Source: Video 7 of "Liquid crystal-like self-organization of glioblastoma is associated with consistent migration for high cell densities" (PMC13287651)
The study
The authors use live imaging of established (U138, LN229) and primary (GBM4, GBM10) human glioblastoma cells to ask how cell density affects migration. They look at single division events, density gradients and the overall density of a closed layer.

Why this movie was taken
It is an example of the confluent monolayer assay, with no free edge and no drug described. Cells, most likely U138, were seeded at 450,000 per well of a 12-well plate and filmed from 24 h later, at 37 °C and 5% CO2. Single panel, greyscale phase contrast, no fluorescent marker. In this assay images were taken every 3 min for 60 h; the movie has no printed clock or scale bar, and its exact time span and frame interval are not stated. The full field in the study is about 0.29 mm².

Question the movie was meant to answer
How do cells in a closed layer move, and does their arrangement change with time and cell density?

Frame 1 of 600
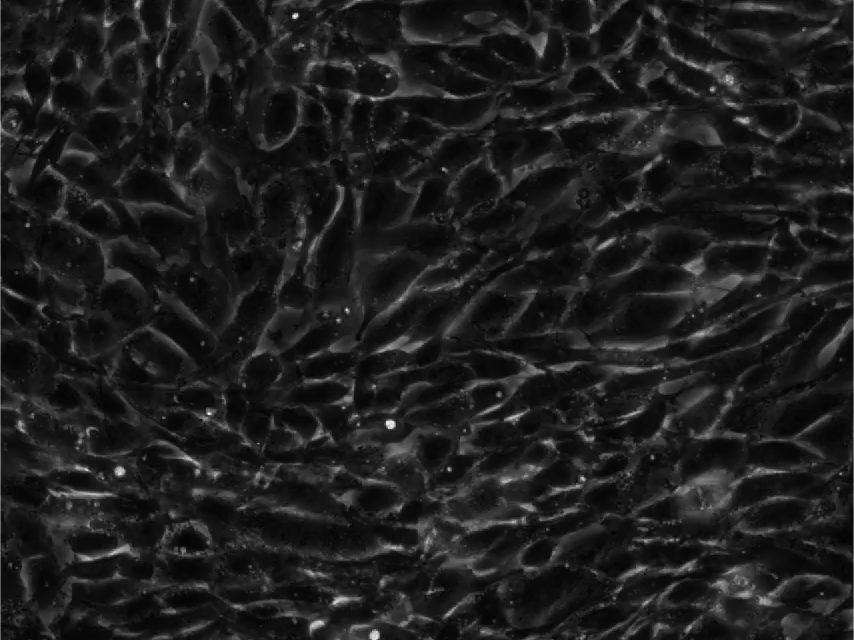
Glioblastoma cells, probably the U138 line, have closed into a sheet in which each cell's neighbours set its limits. Such cells are mesenchymal-like: actin-driven protrusions pull on integrin adhesions to the dish, actomyosin retracts the rear, and cadherin contacts, usually weaker than in epithelia, let neighbours slide past one another. With no free edge, a cell can advance only if others give way, so movement depends on crowding, contact guidance and how much division adds cells. The experiment asks whether such a layer jams, keeps flowing, or sorts into aligned streams as density changes.

At the start, the layer is essentially confluent, with cell bodies packed against each other and phase contrast picking out their thin borders. Order is already present but local: over much of the sheet spindle-shaped cells lie side by side along a shared axis, as in the close-up, while another region holds shorter, polygonal cells and steeply tilted ones, and the two orientations meet in a bend. This resembles the nematic domains known from other elongated cells, which probably arise because long cells pack best in parallel. A few small, rounded, refractile bodies are mitotic or dying cells, or debris; one frame cannot distinguish these, nor show whether the aligned cells are moving.

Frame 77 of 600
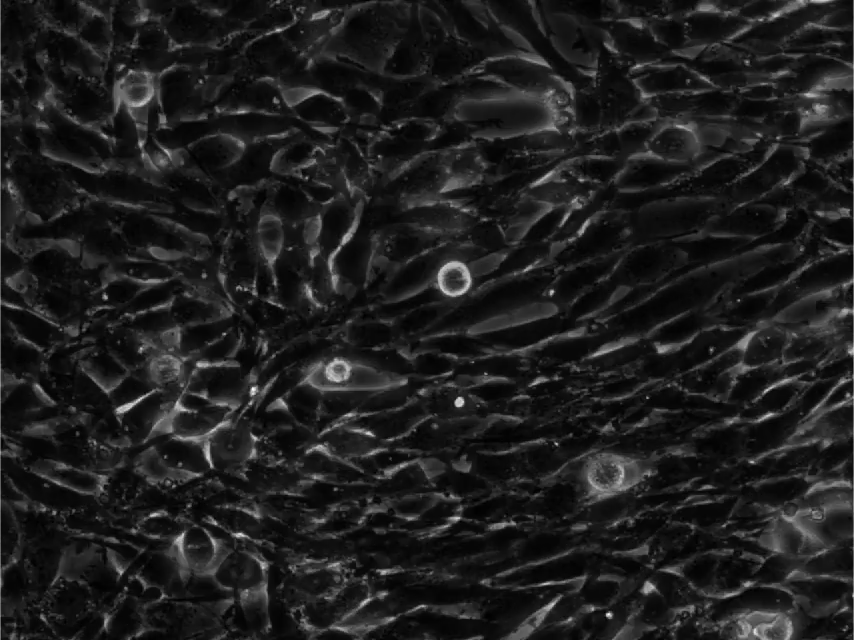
The layer is still fluid and dividing: confluence has neither stopped the cell cycle nor locked cells among fixed neighbours. Mitotic cells round up, divide and flatten back into the sheet at scattered sites, most round forms being gone within a few sampled frames. One close-up cell shows a bar-like metaphase plate, and nearby a daughter pair lies across the local cell axis, so neighbours' alignment does not strictly dictate where daughters land. In other cells, rounding comes from Cdk1-driven loss of adhesions and a RhoA-stiffened actomyosin cortex, which probably helps a crowded cell push out space.

Around these divisions the sheet moves everywhere, faster along the main axis than across it (roughly 0.9 against 0.6 µm per frame). Small groups of neighbours travel in opposite directions in about equal shares, so the layer as a whole goes nowhere. The right becomes a more uniform array of slender, parallel cells; the lower left loosens and then partly recovers, and the upper left still conflicts. Division probably contributes by tightening the packing and favouring side-by-side sliding. The small bright body in the close-up drifts slowly but never divides or spreads, so it is more likely debris or a dead cell remnant than a mitotic cell.

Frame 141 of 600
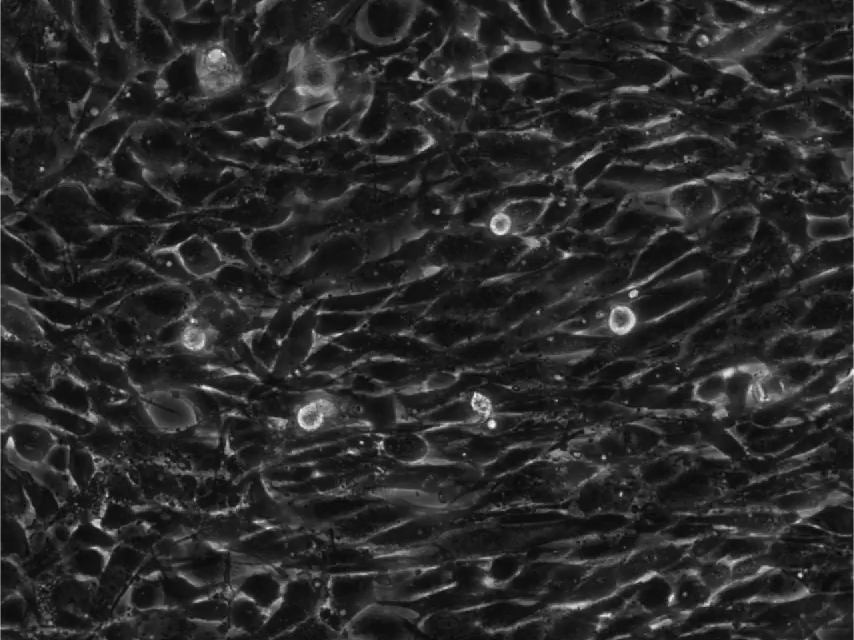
The layer is extending its shared axis into the region where orientations conflicted: the steep, curved cells in the centre-left have largely given way to slender cells lying roughly parallel to the stream on their right. A small wedge of tilted cells persists, and the lower left stays polygonal, so order is spreading unevenly. Probably cells turn and slide until they fit beside aligned neighbours, as in other nematic cell layers. Outlines alone cannot separate turning in place from replacement by incoming cells.

Division continues alongside this ordering without visibly breaking it. The large round cell at the centre gives way to a ruffled, elongated form that flattens, consistent with daughters respreading along the local axis, while metaphase plates and paired daughters appear elsewhere. Each division probably disturbs the packing only briefly before neighbours realign the daughters. One crumpled, refractile body near the centre lasts through most of the interval without spreading, so it is probably a dying cell or its remains.

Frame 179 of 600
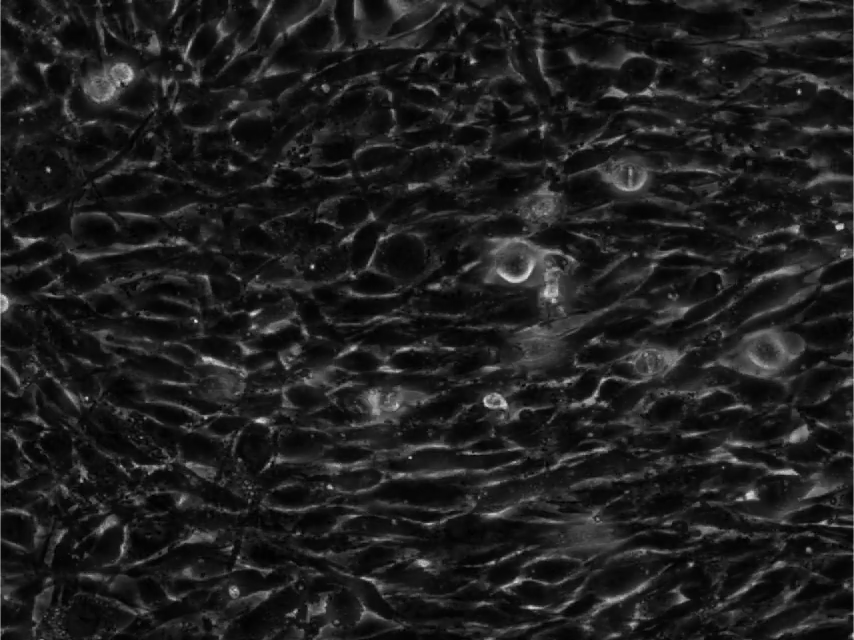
The sheet keeps aligning as it divides: the wedge of tilted cells left of centre has dissolved, and slender cells lying along the main stream's axis now occupy that place. The remaining conflict sits toward the margins, with steep cells along the upper-left edge and oblique ones at the lower left. Those mismatched regions probably persist because opposing neighbours hold each other at an angle. Movement is becoming more axial too: cells shift about 1.8 times farther along the stream than across it, in files only a cell or two wide that head opposite ways in equal shares, so nothing streams as a whole.

Division remains frequent. A metaphase plate in the upper right stands across the local cell axis, which predicts daughters separating along the stream; in other cells, elongated shape and retained adhesions can orient the spindle this way. The earlier crosswise pair shows that this bias is not absolute. At the upper left, a mitotic cell has produced two touching daughters, still rounded. The crumpled body near the centre has become smaller and more compact without spreading, strengthening its reading as a dead or dying cell's remains.

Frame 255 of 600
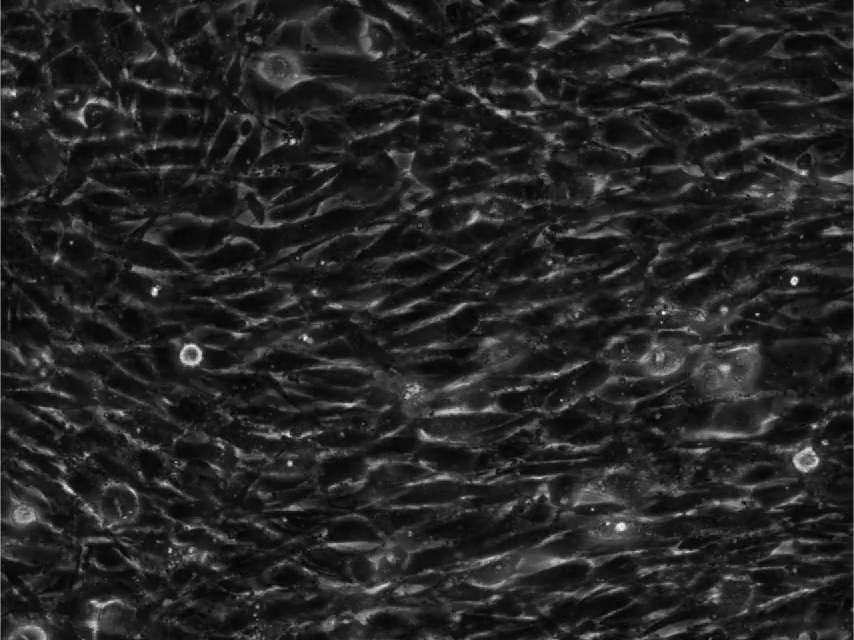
The layer keeps smoothing its orientation while it divides. At the lower left, cells now curve gradually into the main stream instead of meeting it at an abrupt angle, whereas steep and polygonal cells still hold the upper-left region. Much of the sheet looks more finely packed, consistent with division adding cells to a closed space. Neighbours probably relax small angular mismatches by sliding and turning, leaving a broad bend where the axes differ most.

The upper-left daughters have rejoined the sheet, but mitotic exit is not uniformly quick. In the close-up, a rounded cell that at times shows a bar-like chromosome plate holds its place for about 70 frames, many times longer than the plate stage of neighbours that divide, then sinks back into the sheet over a few frames with no clear split. A long checkpoint arrest ending in slippage would fit, though a flat division could be missed. The softer forms that then appear beside it are probably not its daughters: one looks like a newly rounded neighbour, and the other is a separate cell that had its own plate. The crumpled remnant near the centre has drifted and become granular, consistent with a dead cell breaking up.

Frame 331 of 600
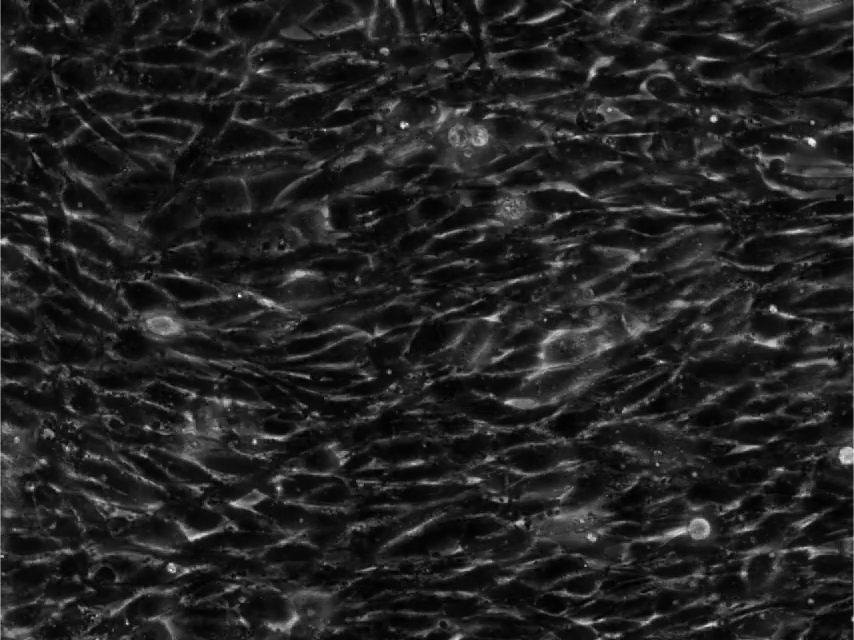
The layer keeps dividing without losing its orientation, and one division now supports the earlier spindle prediction. In the close-up, a metaphase plate stands across the local cell axis; two softer forms then lie apart along the stream and soon blend into it. Aligned neighbours probably favour this geometry by shaping the mitotic cell or preserving its adhesions along their axis, so daughters need little reorientation.

Other rounded cells last much longer. One at the left-centre and one near the top stay round through most of the interval; these could be in prolonged mitosis, or loosely attached or dying. The right-hand one drifts to the field's edge and returns touching a second sphere, and neither spreads. The pair could be sisters from a division at the edge, but each is about as large as the single cell was, so a second loose cell arriving from outside fits as well.

The upper-left cells have become more elongated along the main axis, but dark, steep cells or processes cross over them. Overlap there suggests the layer is not strictly one cell thick, which may let misaligned cells persist without forcing neighbours to turn. Elsewhere the sheet bends smoothly, and cells now move about twice as far along the axis as across it, as short files sliding opposite ways with no net flow.

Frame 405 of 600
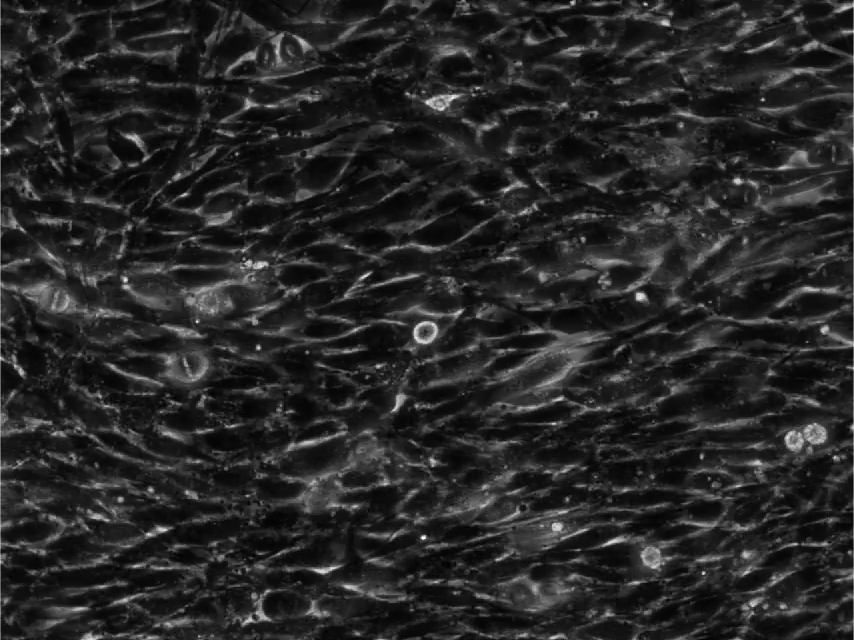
The layer keeps its orientation while cells enter and leave mitosis, so alignment is being maintained against repeated disruption. Several metaphase plates lie across the stream. One left-hand mitotic cell keeps pointed ends along it, supporting the idea that incomplete rounding and retained adhesions help orient the spindle. Near the upper edge, paired forms within one outline now lie along the local axis, consistent with late division. The rounded pair seen earlier near the top soon becomes softer forms that move apart, so daughters respreading fits better than prolonged mitosis.

In the close-up, the lower round cell never spreads and becomes rougher-edged while drifting; it is probably loosely attached or dying. The bright pair to its right also stays round while shifting in and out of view, apparently above the sheet, whether failed daughters or detached cells.

Steep dark cells or processes still cross the upper left, so overlap continues to shelter that misalignment.

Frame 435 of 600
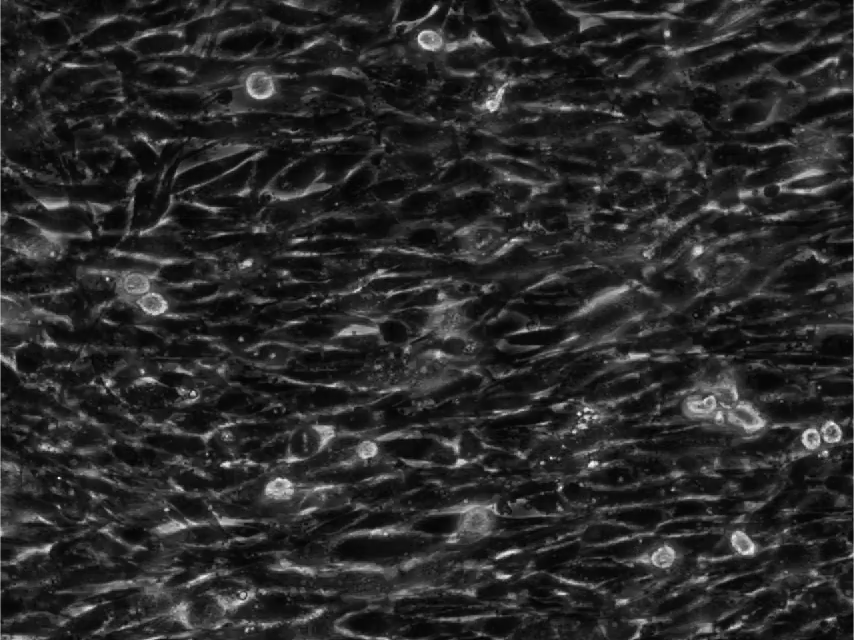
The sheet is still dividing, and one unusually large cell shows mitosis going less smoothly. It rounds up among aligned neighbours and keeps a metaphase plate through several sampled moments, the plate tilting as though the spindle were rotating, then gives way to irregular, ruffled lobes. This may be a violently blebbing anaphase or cytokinesis; its size suggests extra DNA, so multipolar division or mitotic death is also possible. By contrast, the left-hand metaphase cell soon softens into the layer.

Small round cells have become more numerous. The right-hand pair and the rough-edged lower cell remain unspread, and others join them, supporting loose attachment or death; crowding probably contributes by denying cells room to respread. Persistence is not decisive, though: the central round cell appears as a pair late, then is no longer visible, consistent with division.

In the upper left, the long, steep cells have shrunk to a small crossing wedge as surrounding cells align, so overlap delayed ordering there but did not prevent it.

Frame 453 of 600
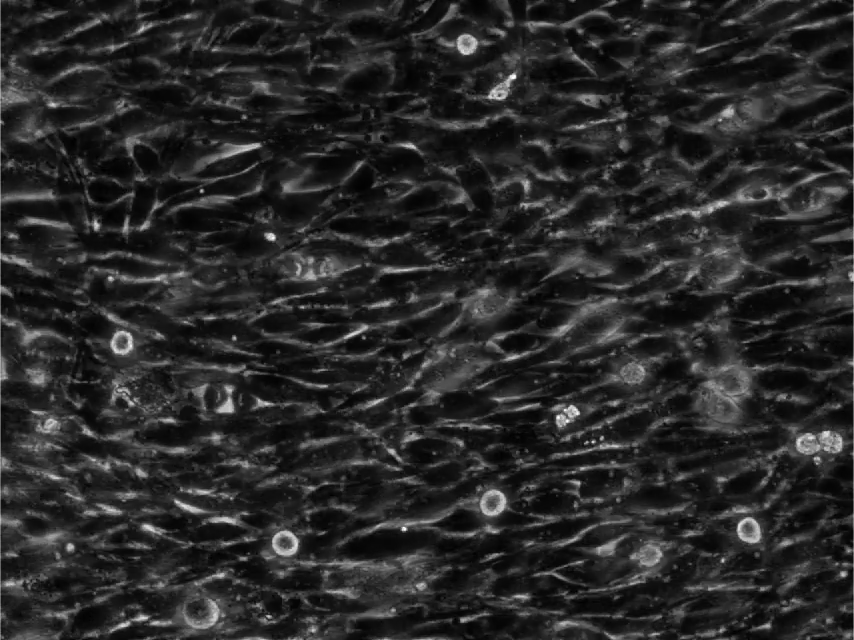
The sheet completes divisions that feed daughters back along its axis, and the oversized right-hand cell now reads as a division rather than mitotic death. Its ruffled lobes resolve into two round bodies, which soften and flatten one after the other; blurred forms beside them leave a multipolar division possible.

In the close-up, a mitotic cell keeps pointed ends along the stream with its metaphase plate across it, then appears as two daughters side by side on that axis. These ends are probably retained adhesions that guide the spindle and later respreading. Daughters need not respread together: of the left-hand pair, one flattens while the other stays round and drifts away.

The lower rough-edged cell becomes smooth and round while still drifting, so loose attachment fits better than death. The far-right pair, however, turns lumpy, suggesting dying cells. At the upper left some steep dark cells still stand, but cells lying off the stream's axis cover less of the region than before, so ordering there is advancing slowly.

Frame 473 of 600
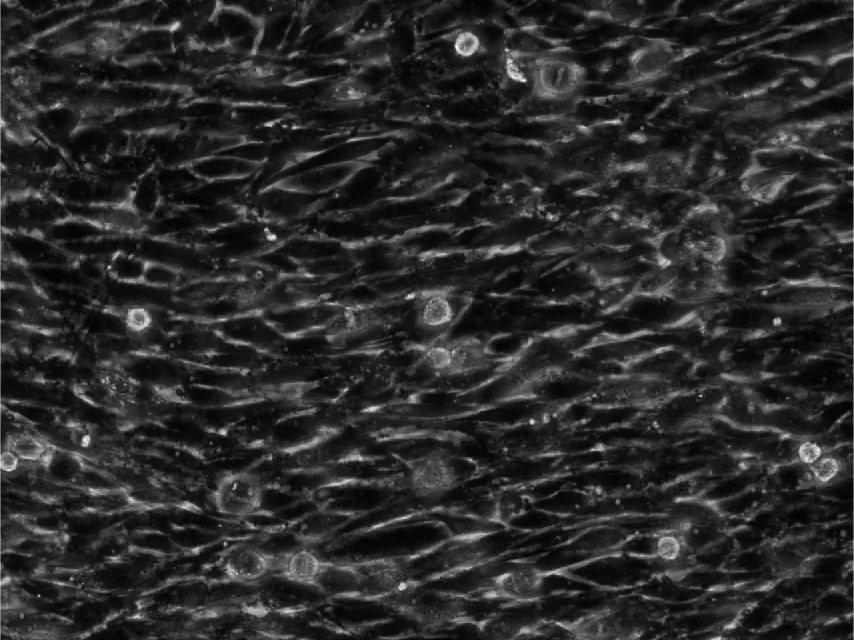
The sheet is absorbing a burst of divisions, and roundness alone again proves a poor sign of detachment. The smooth cell in the lower left of the close-up, round for many frames, becomes ruffled, then two adjoining bodies that flatten: a slow mitosis. It is not the drifting, loosely attached cell I followed earlier, which lies farther along the stream and is still round.

Division geometry is varied. On the right, a cell rounds up and splits into two bodies stacked across the stream, which soon become broad, ruffled forms, so aligned neighbours bias the spindle without fixing it. On the left, a metaphase plate in a cell with pointed ends stands across the stream, and its two halves then part along it; a new plate near the top has the same orientation. At the centre, a large rounded cell breaks into small bodies, then softens.

The lumpy remnant in the close-up shrinks to specks, probably fragmenting or being engulfed by neighbours. The far-right pair and the top round cell still do not spread. At the upper left, the steep cells have receded further as aligned cells take their place.

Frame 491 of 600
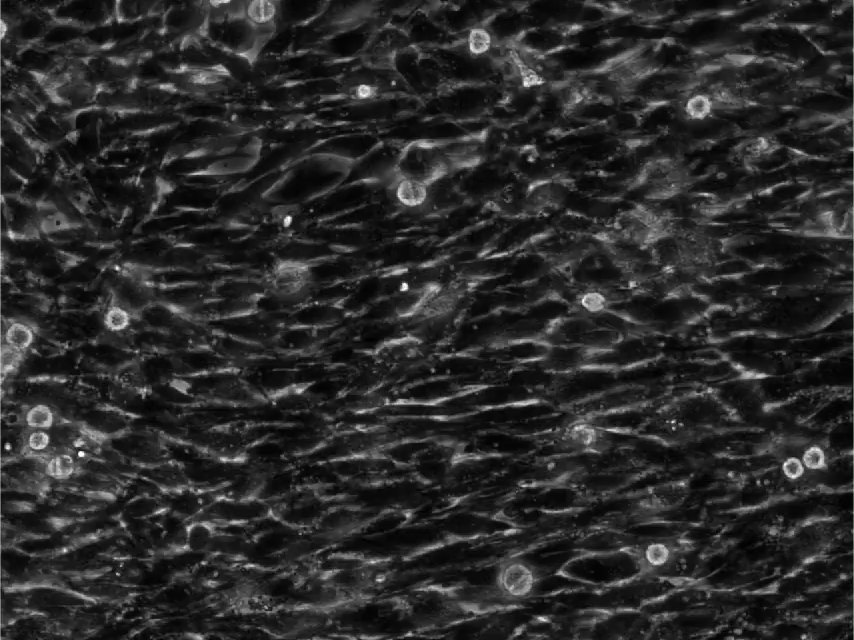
The sheet turns over its mitotic cells: earlier ones finish while new ones round up. In the close-up, the large cell splits into two stacked bodies that soon flatten into the layer, and the rounded pair below it turns ruffled and then blends in. The plate-bearing cell near the top also gives way to soft forms spread along the stream. The central cell takes longer, passing through a ruffled stage before lengthening.

At the left of the close-up, a dark spindle-shaped cell draws in its ends, rounds up and forms a metaphase plate across the stream, probably having loosened its adhesions as its cortex stiffened. Another cell, near the bottom, holds an oblique plate, so alignment biases the spindle without fixing it.

The far-right pair rotates together without spreading, which shows weak anchorage; both cells now look smooth, weakening my reading of them as dying. Steep dark cells again cross the upper left, so that conflict remains unresolved.

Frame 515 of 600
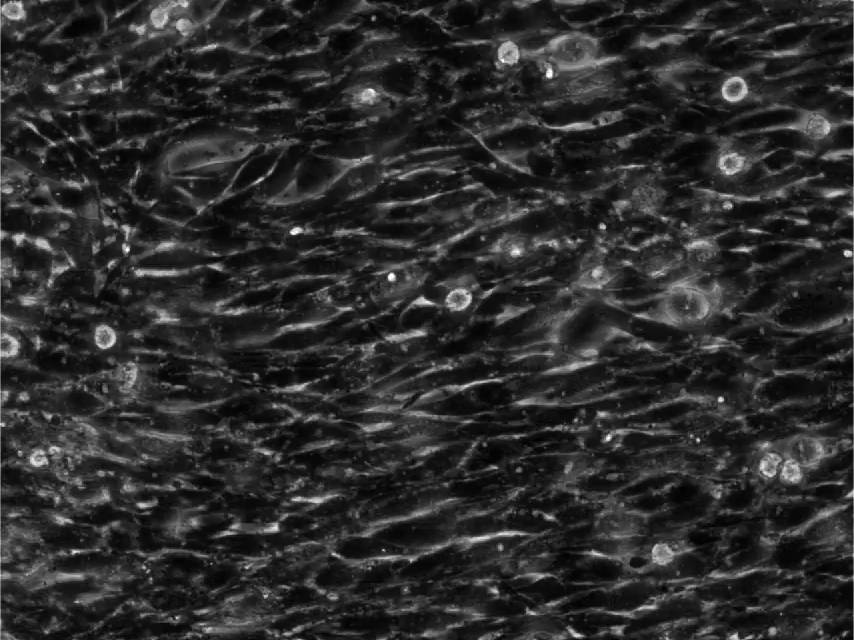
The sheet keeps pairing mitotic exit with new entry while the stream's axis survives. In the upper left of the close-up, a cell with a plate across the stream gives rise to two bodies separated along it, which then blend in. Its outline stays soft and broad, so full rounding seems unnecessary for alignment to guide the spindle. The plate-bearing cell near the bottom stays round for a while, becomes two small adjoining bodies, then quickly disappears among its neighbours, so metaphase probably takes longer than respreading.

New entries replace these. A small central cell rounds up, and a much larger one to its right draws into a round form inside a wider spread margin. Near the top left, another large cell breaks into several lobes, either blebbing or dividing multipolarly.

The far-right pair still does not spread and is lumpy again, reviving death as a possibility. Steep dark cells cross a broad, flat cell at the upper left, so overlap there continues.

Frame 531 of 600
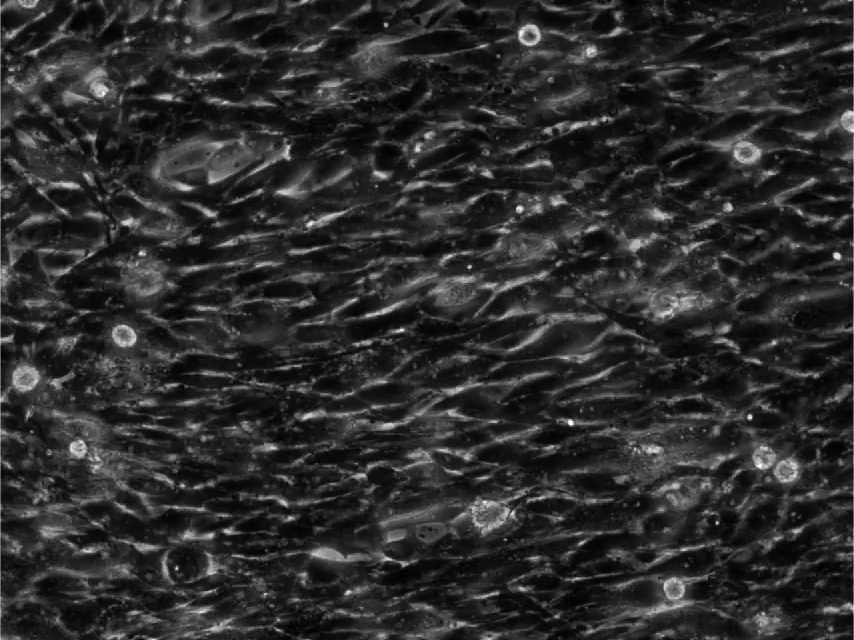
The sheet keeps dividing, but some cells now also seem to come apart within it. In the close-up, the large right-hand cell does turn out to be mitotic: it keeps a broad metaphase plate, increasingly upright across the stream, through most of the interval, then abruptly becomes bright, irregular lobes. This slow alignment followed by fast change fits spindle checkpoint release and a blebbing anaphase or cytokinesis, though two daughters are not yet distinct. The smaller round cell flattens without a clear split, so either division fell between frames or it simply respread.

Lower down, a broad, flat cell becomes ruffled, and a crumpled, refractile body quickly appears beside its smooth, vacuole-bearing margin, then persists without spreading. Death or violent retraction fits better than ordinary mitosis. At the lower left, a dark, round, sharp-rimmed form also appears late, possibly a swollen cell or large vacuole. Crowding may contribute to both, but the movie cannot show that.

The far-right pair remains unspread, and the stream's axis survives around all of this.

